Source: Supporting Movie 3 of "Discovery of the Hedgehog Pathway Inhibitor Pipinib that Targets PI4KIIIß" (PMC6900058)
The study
The authors screened compounds in a cell-based assay for effects on the Hedgehog pathway, selected a thienopyrimidine they named Pipinib, and looked for its cellular target. Part of the work asks what it does to the lipid PI4P inside living cells.

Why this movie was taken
Mouse NIH/3T3 fibroblasts were transfected with the Golgi marker GT-CFP (β1,4-galactosyltransferase fused to CFP, cyan) together with a PI4P sensor, YFP-PH(FAPP1). This file is the Golgi-marker channel, used to locate the Golgi; the sensor and the DMSO controls are in companion movies. Single panel, fluorescence on black. 30 µM Pipinib is added during filming; the label "30 µM Pipinib" is absent in the first frame and present in the last. The printed clock, read as min:s, runs from -10:05 to 16:02, with zero presumably the addition; 23 frames, on average about 71 s apart. Scale bar 10 µm.

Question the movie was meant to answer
Where is the Golgi marker before and after Pipinib is added, and do its shape, position or brightness change or stay the same?

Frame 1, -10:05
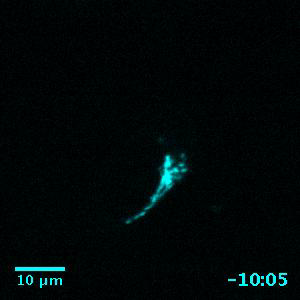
The Golgi of what is probably a single NIH/3T3 fibroblast is compact and intact ten minutes before Pipinib. GT-CFP is held in one juxtanuclear-type array about 18 µm long, although the nucleus and cell edge are unlabelled. A dense body of merged stacks carries short, knobbly elements on one side, and a thin arm of parallel strands tapers away from it, probably stretched along microtubules or around the nucleus. Almost no marker lies elsewhere, so the enzyme is well retained, with no sign of dispersal or return to the ER.

β1,4-galactosyltransferase is a membrane-spanning enzyme of trans cisternae, kept there by continual recycling while cargo passes through. From other work, PI 4-kinases, notably PI4KIIIβ and PI4KIIα, make PI4P on these membranes, where the lipid, together with Arf1, recruits FAPP1's PH domain and helps drive export toward the plasma membrane.

The experiment asks whether Pipinib alters that lipid. A PI4P sensor could leave the Golgi because its lipid is lost or because the organelle itself falls apart. GT-CFP is anchored in the membrane independently of PI4P binding, so it separates these possibilities. This frame sets the baseline for shape, position and brightness; it does not report PI4P itself.

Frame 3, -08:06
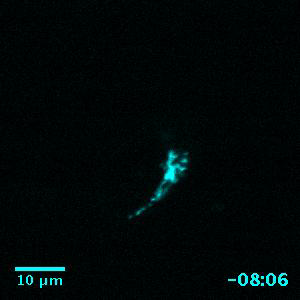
The Golgi is remodelling while staying one connected organelle, and this is its normal behaviour because Pipinib is still eight minutes away. The whole array has moved by about 1 µm, mostly in the second minute. Body and arm tip shift together, so the cell, or the stage, probably carried it rather than the Golgi changing internally.

Local changes are superimposed on that shift. The thin arm has gone from nearly continuous strands to a row of beads with a faint gap, and the short side elements have regrouped. Tubules linking the stacks probably thin, pinch and refuse as dynein and kinesin pull along microtubules, though a slight tilt out of focus would also dim the arm. The dense body remains bright and almost no GT-CFP appears elsewhere, so the enzyme is still retained.

Small drift and beading of the arm therefore belong to the untreated baseline and cannot later be credited to the drug on their own.

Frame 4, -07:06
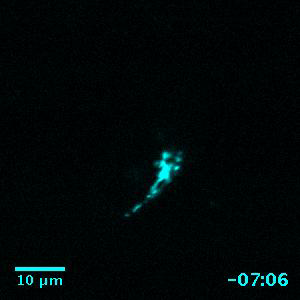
The Golgi is now changing its internal geometry as well as being carried along, still seven minutes before Pipinib. The dense body and its side elements have moved about 1.2 µm, while the arm tip moved about 1 µm along a different line and so ended 0.6-0.9 µm nearer the body; stage drift alone cannot explain that difference. The arm is slightly shorter as a result, perhaps because dynein pulls the stacks together or the nucleus and cytoskeleton shift around them; a small rotation or tilt of the cell could look similar.

The body has become broader and more compact, and the side elements have rounded into knobs, one barely joined to it. The outer arm has separated into a short rod and a terminal bead. Thin tubules probably still bridge these gaps below detection, although a focus change could also round and thicken the parts.

GT-CFP remains in the Golgi array with no clear rise elsewhere, so the enzyme is being redistributed within the organelle, not lost from it. Uneven movement and partial separation now belong to the untreated baseline.

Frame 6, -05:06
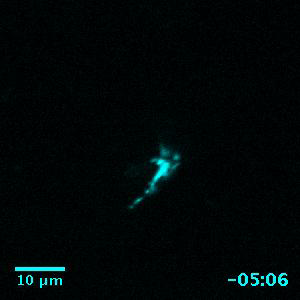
The Golgi is drawing its extended arm toward the main body and reconnecting pieces that had looked separate, still five minutes before Pipinib. The arm tip moved about 1.8 µm, the body about half that, so the array is roughly 2 µm shorter. The tip, which lagged before, is now catching up, as expected if dynein reels the elements along microtubules toward the centrosome; rotation or tilt of the cell could also foreshorten the arm.

The terminal bead and rod have nearly rejoined, supporting the idea that thin tubules bridged that gap. The body's broadening was transient: it has narrowed and merged with the inner arm strands, while a side projection has lengthened into a hook. The knob beyond the body turned dim and diffuse in the first minute, probably because it left the focal plane, since sharp elements persist beside it and no GT-CFP has spread into the cytoplasm.

Shortening, reconnection and local dimming therefore also occur without drug.

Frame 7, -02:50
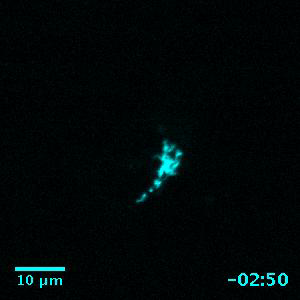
The Golgi is gathering into a broader, more openly networked body, still almost three minutes before Pipinib. The diffuse knob has returned sharp and bright, supporting the earlier view that it had left focus rather than lost enzyme. It now joins the body through short bridges around dark gaps, and the side elements have merged with the body's flank, as expected of cisternae linked by tubules. Some of this apparent fusion may simply be ribbon coming into the focal plane.

The arm tip moved about 1.5 µm, while the body and outer knobs moved 1-1.4 µm in much the same direction, so the arm closed up by roughly half a micrometre on top of a shift shared by the whole array. The inner arm has resolved into a blob and a bead, with a short rod beyond, and the hook has thinned to a faint curved tubule.

More GT-CFP is visible, but new enzyme could hardly accumulate in two minutes; better focus is likelier. Brightness therefore also fluctuates without drug, while the enzyme stays confined to the Golgi.

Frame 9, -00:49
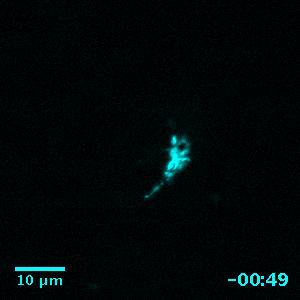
The Golgi is being carried as a unit while its membranes reorganise locally, still 49 s before Pipinib. The outer knob, body and arm tip all moved about 1.8 µm in the same direction, mostly in the second minute, and the array kept its length of roughly 13-14 µm. Cell movement or stage drift therefore explains this step better than dynein reeling the arm inward, and the earlier shortening has stopped.

Within the array, the arm's outer beads and rod first became a thin strand, which still has a faint gap near the body, while the inner blob joined the body's tapered end. The knobs next to the body now ring a dark hole about 1 µm wide, perhaps a gap between linked cisternae or an unlabelled organelle such as an endosome. The outermost knob has nearly parted from the body, probably by tubule thinning or a focus change.

The untreated Golgi thus enters the drug phase mobile and constantly remodelling, with GT-CFP still bright and retained.

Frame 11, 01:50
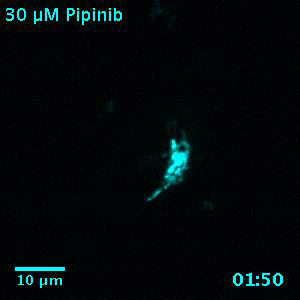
The Golgi stays intact and keeps its enzyme through the first 1 min 50 s of Pipinib. The array shifts about 1 µm one way, then about 1.5 µm back, while its length stays near 13-14 µm. Knob and arm tip move broadly together, so cell movement, or a stage disturbance as drug was added, is likelier than forces within the organelle.

Inside it, membranes keep regrouping as they did before the drug. The nearly parted knob has lengthened and rejoined the body, supporting a thin bridge there, and the arm has thickened and reconnected through beads. The lateral tubule has merged into the flank, while the dark hole persists. The body also looks fuller, with total marker signal up by roughly a fifth; more ribbon in focus explains that better than new enzyme in under three minutes.

Sparse faint spots lie away from the Golgi. Those just beyond its upper end preceded Pipinib and may be carriers or endosomes. The faint patches farther out, above the nuclear side and beyond the arm, fall outside the cell outline in the companion sensor channel of this cell, so they are probably debris or neighbouring material. No ER pattern or cytoplasmic haze appears. Pipinib thus causes no detectable early Golgi collapse, though this marker cannot show whether PI4P has already changed.

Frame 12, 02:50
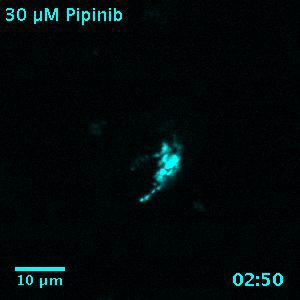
The Golgi puts out, or brings into focus, a faint lateral strand while its main ribbon stays intact under Pipinib. The strand leaves the base of the upper knob and curves away for about 6 µm, where only weak specks were visible a minute earlier. It is probably a membrane tubule or thin ribbon extension carrying a little GT-CFP. Kinesin could pull one this far in a minute, but a strand rising into the focal plane would look the same, and that reading is favoured because a dim haze already lay at much the same place beside the Golgi before the drug, around -05:06. In other work, disturbing PI 4-kinase function can promote Golgi tubulation, but one strand cannot show that here, since shorter tubules came and went before the drug.

The body and arm tip moved together by almost 2 µm, and a faint object outside the cell shifted just as far, so the whole field drifted. The arm is beaded again, and the rim of the dark hole has dimmed, perhaps through focus.

Most GT-CFP remains in the bright body. In the companion recording of this same cell, the PI4P sensor on the Golgi falls from about 11 to 6 times its cytoplasmic level in this same minute, so lipid or sensor binding is dropping while the enzyme stays put.

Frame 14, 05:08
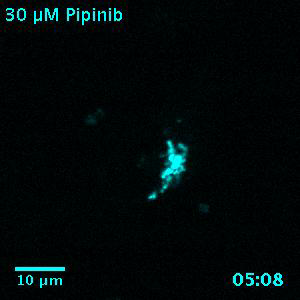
The Golgi keeps its enzyme and stays compact five minutes into Pipinib, while the faint lateral strand proves short-lived. Within a minute it became a short stub and separate specks, and both have since faded. A tubule that breaks or retracts fits, but so does a strand leaving focus; either way, this is not progressive tubulation.

The main ribbon keeps remodelling. The upper knob has lengthened into a finger about 3 µm long, and a curved strand now stands out opposite it, so the former hole looks like an open cleft. At the other end, the arm's tip has visually parted from its beads by roughly 1 µm, resembling the gaps seen before drug.

The body moved about 1.2 µm, matched by a faint object outside the cell, so that part is drift of the field. The arm tip moved about 1.8 µm and so came roughly 0.6 µm closer to the body; dynein pulling or a slight cell rotation could do this. GT-CFP remains bright in the body, with no ER pattern or haze, so trans-Golgi membranes persist, whatever their PI4P.

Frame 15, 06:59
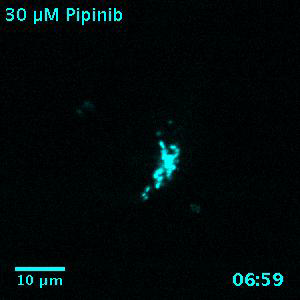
Seven minutes into Pipinib, the Golgi's membranes regroup without dispersing. The upper finger and body shifted about 1.5 µm and the arm tip slightly less in the same direction, while the array kept its length of roughly 12 µm. A faint object outside the cell moved equally far, so drift of the field is likelier than pulling within the organelle.

Inside the ribbon, the curved strand has brightened and joins the body more clearly, making the open cleft cup-shaped, while the finger has narrowed below its tip. The inner arm beads have thickened and merged with the lower lobe, now partly set apart from the body, whereas the detached arm tip has resolved into about three small beads. Tubules probably fuse in one place and thin in another, though a focus change could contribute.

Two specks beyond the upper end, dim since before the drug, have become sharper and up to about twice as bright. They may be carriers gaining a little enzyme, or simply better focused, and hold a tiny share of the marker. The beading stays local and resembles that before drug. GT-CFP remains bright and retained, with no sign of redistribution to the ER, so this marker still shows no clear Pipinib-specific change.

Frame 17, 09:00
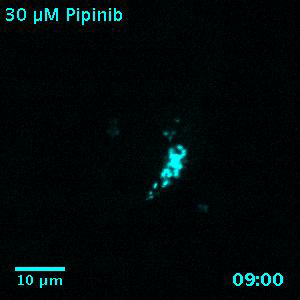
The Golgi briefly stretches its upper finger into a thin tubule and then loses that connection, while the main ribbon stays intact nine minutes into Pipinib. In the first minute the finger thinned and reached the nearest faint spot, which was already there. A minute later only a stub remained, with a cluster of dim specks about 2 µm beyond it. Motor pulling followed by fission would explain this, or a tubule that beaded or left focus. Tubules also thinned and parted before the drug, so one such event is not evidence of drug-driven fragmentation.

The body, the nearest distant spots and, slightly less, the arm tip shifted together by 1-1.5 µm, mostly in the second minute, and an object outside the cell shifted likewise, pointing to drift of the field. A diffuse faint object farther away moved about 7 µm toward the Golgi, but it lies beyond the cell outline seen in the companion channel, so it is probably floating debris and not cargo of this cell.

A small gap opened in the lower lobe and the outer arm remains beaded, but most GT-CFP stays in the bright body, without ER-like spread. The trans-Golgi is still present to bind the PI4P sensor, yet in the companion recording of this cell the sensor is now only about twice as bright there as in the cytoplasm.

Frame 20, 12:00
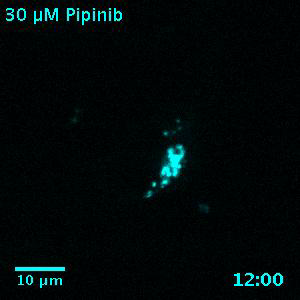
Twelve minutes into Pipinib, the Golgi is in a quiet phase, remodelling locally while its overall form holds. Over three minutes the body and arm shift only about 0.5 µm or less, so drift has nearly stopped and the remaining changes are easier to credit to the membranes themselves.

Those membranes still regroup. The two sides of the open cleft draw together within the first minute until they almost enclose a dark hole, and the gap in the lower lobe deepens, leaving an arch. The beads at the arm tip blur into a faint streak. Beyond the upper end, the cluster of detached specks spreads in the first minute into a row about 3 µm long and then hardly moves, perhaps carriers on one microtubule or a beaded tubule. Tubule fusion and thinning, or slight focus changes, could explain these, and they match pre-drug behaviour.

The distant diffuse object moves about 8 µm away again, accelerating and changing shape, but it stays outside the cell outline and so tells nothing about this Golgi. GT-CFP remains bright in the main ribbon, without ER-like spread, so Pipinib still has not visibly displaced this trans-Golgi enzyme.

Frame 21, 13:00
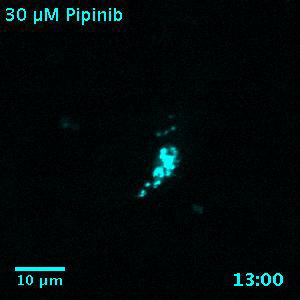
The Golgi stays whole and nearly still within its cell thirteen minutes into Pipinib. The body, arm and most detached specks appear to move about 1.3-1.5 µm the same way in one minute, but a faint object outside the cell and the neighbouring cell in the companion channel move about as far. Stage drift therefore explains this step, not cell crawling or motors pulling on the ribbon, whose length stays near 12 µm.

Local membranes keep regrouping. The nearly closed hole reopens between its two sides and one rim dims, while the arch in the lower lobe fills into a rounded mass with a small notch. The arm tip sharpens from a streak into beads, supporting a focus contribution to its earlier blurring. The three specks keep their row of about 3 µm beyond the upper end, so whatever carries them has not moved them relative to the ribbon.

GT-CFP remains concentrated in the ribbon without ER-like spread, so Pipinib still shows no visible effect on trans-Golgi retention.

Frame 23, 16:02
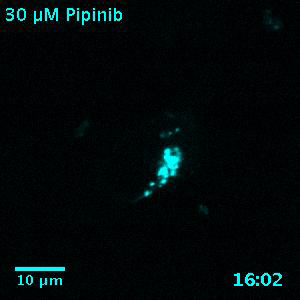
The Golgi ends the movie intact and still retaining its enzyme after 16 minutes in Pipinib, while its arm sends out one thin tubule. Between 14:00 and 16:02 a faint strand grows, or comes into focus, about 3 µm beyond the terminal bead, whose two parts have merged. Kinesin could pull it along a microtubule; a shorter faint streak showed at the same tip from 10:00 to 12:00. The ribbon, specks and an object outside the cell share a shift of about 1 µm, mostly in the first minute, so this is drift. The lower lobe's arch reopens and fills again.

Most shortening, from about 18 to 13-14 µm, preceded the drug. The arm now looks more beaded, but in the DMSO control cell a long arm also thins and parts into separate rods late in filming, so parting needs no drug; one cell each cannot exclude a subtle effect. Bright regions are saturated, which could hide modest intensity changes.

Even so, GT-CFP shows no ER-like spread. In the companion recording of this cell the PI4P sensor has fallen from at least 11 times the cytoplasmic level to less than twice it. Golgi collapse cannot explain that loss, which points to PI4P or its binding.

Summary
The Golgi of this single fibroblast stays a compact, bright ribbon that remodels constantly and keeps its enzyme. GT-CFP resides in trans cisternae, where PI4P also forms, but its membrane anchoring does not depend on PI4P binding. It therefore reports whether the organelle persists, not whether the lipid does.

Before Pipinib (-10:05 to -00:49), the ribbon shortens from about 18 to 13-14 µm. Its long arm draws in and beads, and its body broadens into linked elements around dark gaps, probably through motor pulling and tubule fusion and fission; focus and cell rotation may contribute.

After addition, the same behaviour continues. A lateral strand about 6 µm long stands out at 02:50, where a dim haze had lain before the drug, and is gone by 05:08. An upper finger thins and is lost by 09:00; specks beyond it, some present earlier, brighten from 06:59 and persist. The arm becomes discrete beads, and a fine tubule extends from it by 16:02. Shared shifts of 1-2 µm after addition are mainly stage drift, because an object outside the cell moves with the Golgi. No ER-like pattern or cytoplasmic haze develops.

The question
The marker lies in one compact Golgi array before and after Pipinib, so retention is answered clearly for this cell, over 16 minutes. Frames -10:05, -05:06, 02:50, 09:00 and 16:02 show it.

Shape does change, but most compaction precedes the drug (-10:05 to -00:49). The more separate arm beads at 09:00 and 16:02 could be a mild drug effect or continued remodelling; the DMSO control cell's arm also parts into rods from 12:20. Position changes by a few micrometres, mostly before addition. Total marker signal is about a sixth higher after 01:50 than before the drug, without later loss; focus and saturation prevent a firm reading.

PI4P is not shown here, but the companion movie follows its sensor in this same cell. The sensor falls from at least 11 times the cytoplasmic level at 01:50 to about 3 times at 05:08 and under 2 times at 16:02, while in DMSO it dims partly but stays sharply on the Golgi. The sensor's loss is therefore not Golgi collapse or dispersal. Since FAPP1's PH domain needs Arf1 as well as PI4P (PMC6567041), lost lipid is the likely cause but not proved by these movies. Subtle structural effects need more cells.

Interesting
The Golgi compacts before any drug arrives. The visible cell section also narrows around -06:06 to -05:06, so focus or tilt contributes, yet the array stays short after the section widens again. Cell turning, retraction or a response to imaging light could reorganise its microtubule tracks. I am fairly sure of the shortening and unsure of its cause. Z-stacks with a microtubule or centrosome label, at several light doses, would separate these.

A dark gap about 1 µm wide recurs in the body from -01:49 to 16:02, opening and closing. It may be a space between cisternae or an organelle, such as an endosome, nestled there. I am confident a gap recurs, but not that it is the same one. Co-imaging endosomes and a cis-Golgi marker, then electron microscopy of the same cell, would test this.

The enzyme stays although the PI4P sensor leaves. Some Golgi enzymes are recycled by GOLPH3, which needs PI4P to reach the membrane (PMC8421267), so others might be lost more slowly, and altered PI4P could also shift tubule growth and fission. Confidence in a structural effect is low because beading preceded the drug and parting occurs in DMSO. Following GOLPH3-dependent enzymes for hours, with blinded bead counts across many Pipinib, DMSO and PI4KIIIβ-depleted cells, would test both.

